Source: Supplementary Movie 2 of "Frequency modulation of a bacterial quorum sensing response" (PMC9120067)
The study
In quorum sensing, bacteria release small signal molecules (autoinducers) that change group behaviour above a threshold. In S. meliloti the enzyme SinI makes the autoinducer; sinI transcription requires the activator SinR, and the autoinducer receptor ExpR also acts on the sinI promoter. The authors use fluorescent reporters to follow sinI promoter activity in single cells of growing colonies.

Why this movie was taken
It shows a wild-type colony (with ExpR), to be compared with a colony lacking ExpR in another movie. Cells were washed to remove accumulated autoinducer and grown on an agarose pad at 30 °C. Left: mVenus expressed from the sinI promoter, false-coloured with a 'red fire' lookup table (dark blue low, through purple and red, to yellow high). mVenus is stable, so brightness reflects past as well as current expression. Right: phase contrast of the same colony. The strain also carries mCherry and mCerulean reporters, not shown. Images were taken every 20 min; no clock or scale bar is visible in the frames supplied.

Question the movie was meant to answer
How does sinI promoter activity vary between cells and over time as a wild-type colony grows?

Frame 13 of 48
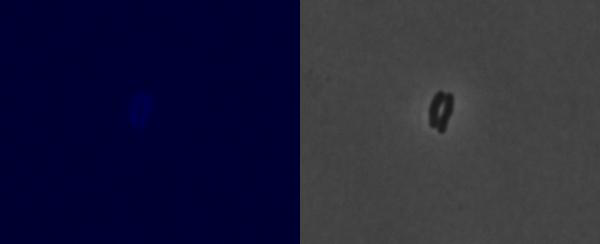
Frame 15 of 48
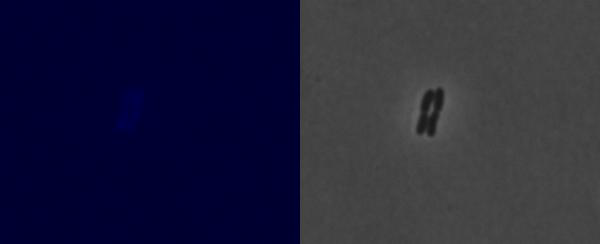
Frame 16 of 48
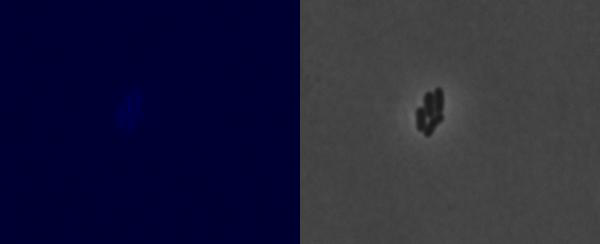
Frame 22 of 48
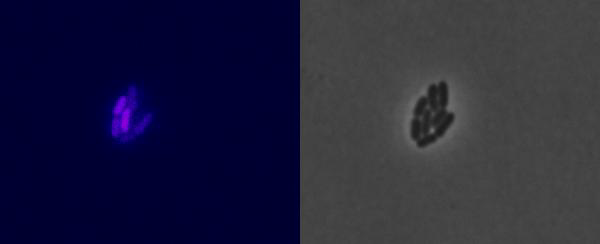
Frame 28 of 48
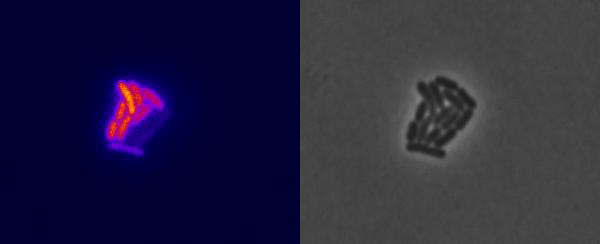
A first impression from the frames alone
The daughter that inherits the newer pole may be the brighter one at the first divisions after firing. Seen: when the early-firing cells divide around 400-440 min, their halves are unequal in mVenus. The brighter half is the lower daughter of the first responder, the upper daughter of the left cell, and the outward-swung half of the pivoted cell rather than its half at the base. Inference: if the preceding division is traced through the sliding, each brighter half carries the pole made at the frame 15-16 division. The dimmer first-responder half and the base half fire later. Established: S. meliloti grows from the new pole and its daughters are not equivalent. Unequal inheritance of SinR, its mRNA or a replication/cell-cycle state could bias which sister fires. With three cases this could be chance, and sliding makes pole assignment uncertain.

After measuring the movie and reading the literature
Early sister cells differ; pole rule unproven
When the first cells to switch on the signal gene divide, their two daughters become unequally bright, but over 13 divisions in two colonies a link to which daughter got the newer cell end was not established.

The decisive test, pole-labelled tracking over many independent colonies, could not be run here. What follows rests on 13 hand-traced firing divisions in two colonies.

Sinorhizobium meliloti switches on its signal-synthase gene sinI in irregular pulses. The first reader saw that when three early-firing cells divide, the brighter daughter in each carries the cell end made at the previous division.

This is partly confirmed. The first responder's lower daughter clearly outshines its sister (539 versus 286 index units at frame 24), as does the left cell's upper daughter (737 versus 458). The pivoted cell is weak, 168 versus 135 at frame 22, and reverses to 157 versus 228 by frame 26. Unscaled brightness agrees in direction at frame 24. The pole trace holds: after the first division both sisters lengthen at their septal ends, as expected for this species.

Timing is informative in two cases. The left cell's daughters (120 and 125) and the first firing pair in the expR- movie (46 and 41) start near equal and then diverge. There the difference is new expression, not unequal sharing of stored mVenus.

Does the pole rule extend? Counting any difference, the newer-pole daughter leads in 10 of 13 divisions on early or mean values (P = 0.092). This lean supports the reader, but many of the ten differ by only a few per cent. Requiring 10% leaves between 4:3 and 6:2, and the last measured frame gives 6 or 7 of 13. Against the rule, both daughters of the first responder later produce a brighter older-pole cell (531 versus 439; 634 versus 425 at frame 29). The expR- colony's largest difference also favours the older pole (668 versus 245), assuming its founders are sisters. A pair that did not visibly fire shows a false threefold difference from lying beside bright cells (265 versus 87), so small differences are unsafe. Divisions within a colony are not independent.

The source paper offers an ordinary explanation. Two promoter copies in one cell correlate weakly, tagged SinR has a half-life near 3 minutes, and pulses may continue in one or both daughters. Figure 1c plots cells 5 and 6, sisters by my tracking, with very different pulses. Its supplement tests colony position and time, not pole age. In E. coli, newer-pole daughters carry slightly more gene products, so a modest bias is conceivable.

Verdict: unequal sisters are seen and already visible in the paper. A pole-age bias is neither shown nor excluded, and its proposed cause, unequal SinR or cell-cycle state, is untested.

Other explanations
1. Real pole-age or daughter-identity bias (about 15%). For: 3 of 3 first divisions at first; 10 of 13 with no threshold. Against: Movie 1's largest difference is opposite, U1a and U1b are opposite, L2 reverses, and the lean disappears at the last frame (6-7 of 13).
2. Unequal inheritance of SinR or its mRNA without a pole rule (a few per cent as main cause). For: SinR is scarce. Against: divergence lasts about an hour while tagged SinR's half-life is about 3 min. Neither was measured in this movie.
3. Neighbour glow or position. Explains the silent L1 pair (265/87); may add to L2, U1a and the small differences. Does not explain U1 or U2. The paper's edge test in wild type at about 50 cells is not significant, but does not cover the 8-cell stage.
4. Unequal partition of stable mVenus. Against: near-equal start, then divergence, in U2 and Movie 1 B. Not excluded for U1, already 202/157 when first seen separated.
5. Wrong pole tracing. Unlikely for the three named cases. Movie 1 assumes its two founders are sisters; opposite-end growth supports this without proving it. Without Movie 1's first division, one of the three strong opposing cases is lost.

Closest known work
PMC9120067 (source, opened): same movie; stochastic pulses, and unequal sisters visible in Fig. 1c. No pole analysis seen.
PMC11578582 (opened): nearest for the pole idea. In E. coli, newer-pole daughters carry more ribosomes and, from the authors' earlier work, more expressed gene products (daughter ratios for ribosomes 1.11 and 1.04). Differs: other species, constitutive-type effect, no quorum-sensing pulses.
PMC7822825 (opened): S. meliloti grows at the new pole; the progeny from the growing-pole compartment is slightly smaller and starts origin migration later. Supports the pole trace; no sinI data.
PMC5526673 (search result only): modelling of heterogeneous autoinducer production.
Further searches gave no paper on pole age and sinI among the titles and openings returned; not exhaustive. What would be left as new is only the unproven pole bias in sinI pulsing.

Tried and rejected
Automatic segmentation over-split cells (25 objects at frame 25 where about 8 are visible), so axes were hand-drawn. The silent L1 pair and its daughters were left out of the 13, because their signal is largely neighbour glow. My first pooled count (6 newer, 3 older, 4 ties) used one threshold; the rerun over three sampling radii, three summary rules and four thresholds showed the count depends on these choices, so no single count is relied on. Divisions after about frame 32 were not traced because crowding makes poles unsafe. The colour map was inverted by a fitted colour path, so only rank and rough ratios are used.

